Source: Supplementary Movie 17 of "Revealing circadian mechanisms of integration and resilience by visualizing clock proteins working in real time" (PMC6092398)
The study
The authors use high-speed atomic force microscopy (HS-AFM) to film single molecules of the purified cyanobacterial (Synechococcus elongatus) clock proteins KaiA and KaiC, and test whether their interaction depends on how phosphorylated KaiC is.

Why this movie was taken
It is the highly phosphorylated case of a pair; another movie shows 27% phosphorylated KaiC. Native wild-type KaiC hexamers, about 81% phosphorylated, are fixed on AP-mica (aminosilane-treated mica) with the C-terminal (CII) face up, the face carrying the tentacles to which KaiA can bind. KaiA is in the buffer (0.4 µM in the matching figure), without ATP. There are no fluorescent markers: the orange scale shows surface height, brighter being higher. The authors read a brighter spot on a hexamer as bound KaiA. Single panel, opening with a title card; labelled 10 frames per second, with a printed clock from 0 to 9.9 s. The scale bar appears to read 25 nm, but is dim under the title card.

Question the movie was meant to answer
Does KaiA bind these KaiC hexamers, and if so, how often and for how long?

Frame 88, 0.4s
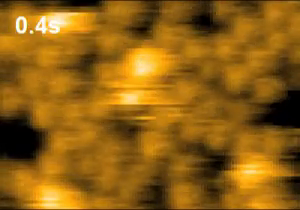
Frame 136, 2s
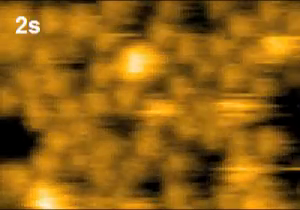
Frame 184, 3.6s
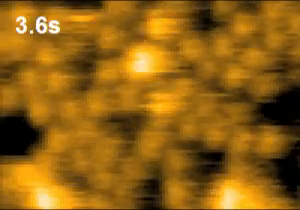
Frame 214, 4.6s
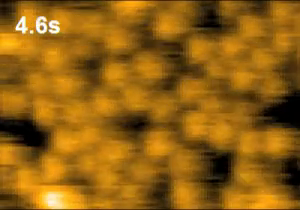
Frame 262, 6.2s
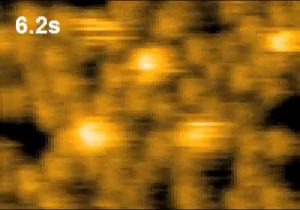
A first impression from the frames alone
One hexamer carries KaiA for most of the record while most hexamers are rarely visited. Seen: the site above centre is raised from 0 to 4.3 s with a near-complete drop at 2.7 s, level from 4.4 to 5.4 s, and raised again from 5.5 s to the end. When empty at 4.6 s it shows a hexamer at its neighbours' height. The field has room for several dozen hexamers, and most are never clearly occupied. Inference: if sites were equivalent and binding independent, so much occupancy on one hexamer would be surprising. An average of 81% phosphorylation could hide a less phosphorylated, higher-affinity hexamer, or this hexamer may have more accessible tentacles. Site-to-site heterogeneity would mean one mean dwell time misdescribes the system.

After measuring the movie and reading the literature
One clock-protein hexamer held its partner unusually long
In a ten-second film of about fifty KaiC hexamers, one carried a bright cap (read as KaiA) in 89 of 101 frames, far more than the paper's half-second average stay predicts, but the long stays already plotted in the paper could produce this without that hexamer being special.

KaiA binds the tentacles on the upper face of KaiC, and the paper gives one exponential residence time per sample: 0.44 s at 81% phosphorylation. The first reader noticed one hexamer that seemed capped almost throughout.

That is really there. The site is raised in 89 of 101 unique frames at thresholds 120-140, with 11 flat frames (4.4-5.4 s) and a one-frame dip at 2.7 s that may be a missed scan. When flat it is a normal or slightly low hexamer (105.5 against a median of 115.9), and its rise matches other long-held sites. It holds about a third of all occupied site-frames, while 21 of 50 sites are never raised at threshold 140. It is not alone: an edge site stayed raised for 52 frames.

Is this hexamer special? The needed test, many successive dwells on the same hexamer, cannot be run on a 10 s record with two or three visits. What can be tested is the homogeneous model. With the published constants it fails: 8.85 s of occupancy occurred in 0 of 1,000 runs. But the paper's own histogram already departs from its fit, with about 25 of 139 dwells above 2 s where 1.5 are expected (bars read by eye). Drawing from that histogram with all sites equal gives such a site in 12-14% of runs, including when the focal dwells are removed, and in 5-6% if two or more visits are required. Two visits each over 4 s are rarer (0.3-0.7%), which speaks for a special hexamer, though that criterion was chosen afterwards and the histogram itself pools any site differences.

The phosphorylation explanation is untested here and the controls disagree. Uniform DE has 0 of 46 comparable sites, in its favour. Uniform DA has 5 of 24 sites raised at least 88 of 102 frames, against it, although some may be aggregates. Supplementary Fig. 4 shows multi-second tails in both uniform mimics with ATP, so mixed phosphorylation is not needed for long holds. In wild-type Movie 2, 4 of 40 sites are always bright and 16 never, but the four never empty, so they do not prove rebinding. Mixed bound nucleotide is another candidate.

Verdict: observation confirmed for 1 of 50 hexamers in one movie. That a single exponential misdescribes the dwells is supported and visible in print, though not discussed in the passages read. Stable affinity differences between hexamers remain possible, not shown. Minutes-long records of a uniform mimic and mixed wild type, comparing successive dwells per hexamer, would decide.

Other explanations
1. Stable difference from the phosphorylation mix: about 17%. For: dwell falls with phosphorylation; an 81% average must contain mixed hexamers; DE has 0 of 46 comparable sites. Against: 5 of 24 sites in uniform DA are raised in at least 88 of 102 frames, though two never dim and may be aggregates; DE and DA show long tails with ATP. KaiA was 1 µM there, 0.4 µM here.
2. Stable difference from another source (tentacle access, tilt, bound nucleotide): about 15%. For: the DA sites; Movie 2, four always-bright sites against 16 of 40 never bright; KaiC-AA hexamers hold mixed ATP/ADP and KaiA binding depends on hydrolysis. No direct test here.
3. One KaiA dimer re-gripping a second tentacle, so visits are one binding: fits the one-frame dip, less so the 11-frame flat gap. A variant of the main explanation, not separable.
4. Contaminant or aggregate: about 5%. Against: flat at normal height for 1.1 s, usual rise; none visible in the printed BSA and GFP panels. For: KaiA with tentacle-less KaiC still shows a few bright spots, at different places in 3 of 4 panels, so brief tentacle-independent contacts occur; persistent ones are not seen there.
5. Drift or display artefact: about 3%. Against: neighbours unchanged, no splice. Raw heights unavailable; grey level uncalibrated.

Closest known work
Nearest opened: PMC6092398 (source). Same molecules; long dwells plotted and mean dwell tied to average phosphorylation. Left as new: only a per-hexamer occupancy count in this one movie and the comparison with a pooled-dwell model.
PMC6549140 (opened): KaiC-AA hexamers with mixed ATP/ADP; KaiA binding depends on ATP hydrolysis. A possible non-phosphorylation source of differences; no single-hexamer kinetics.
Abstract only: PMC7907350 (model of stochastic single-hexamer switching), PMC5371392 (hexamer-level model), PMC7496922 (HS-AFM tip can disrupt binding).
Six searches of open-access titles and abstracts returned no per-hexamer KaiA occupancy analysis; that is not proof of absence.

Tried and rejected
Visit clustering across sites: variance/mean from 1.1 (p=0.27) to 2.6 (p=4e-9) depending on threshold and gap merging; at the lower threshold with gaps merged it is not significant, so it is not used as support. Fixed-threshold maps of Movie 13 flagged permanently tall small peaks, replaced by per-site reading. Movie 6 (single molecule) rejected as a no-KaiA layer control; printed panels used instead. Movie 18 not measured, so the 27% comparison is missing. Late spot shift after 8.5 s coincides with a second cap on the neighbour. My first reading that uniform DE shows almost no tail was narrowed after Supplementary Fig. 4.

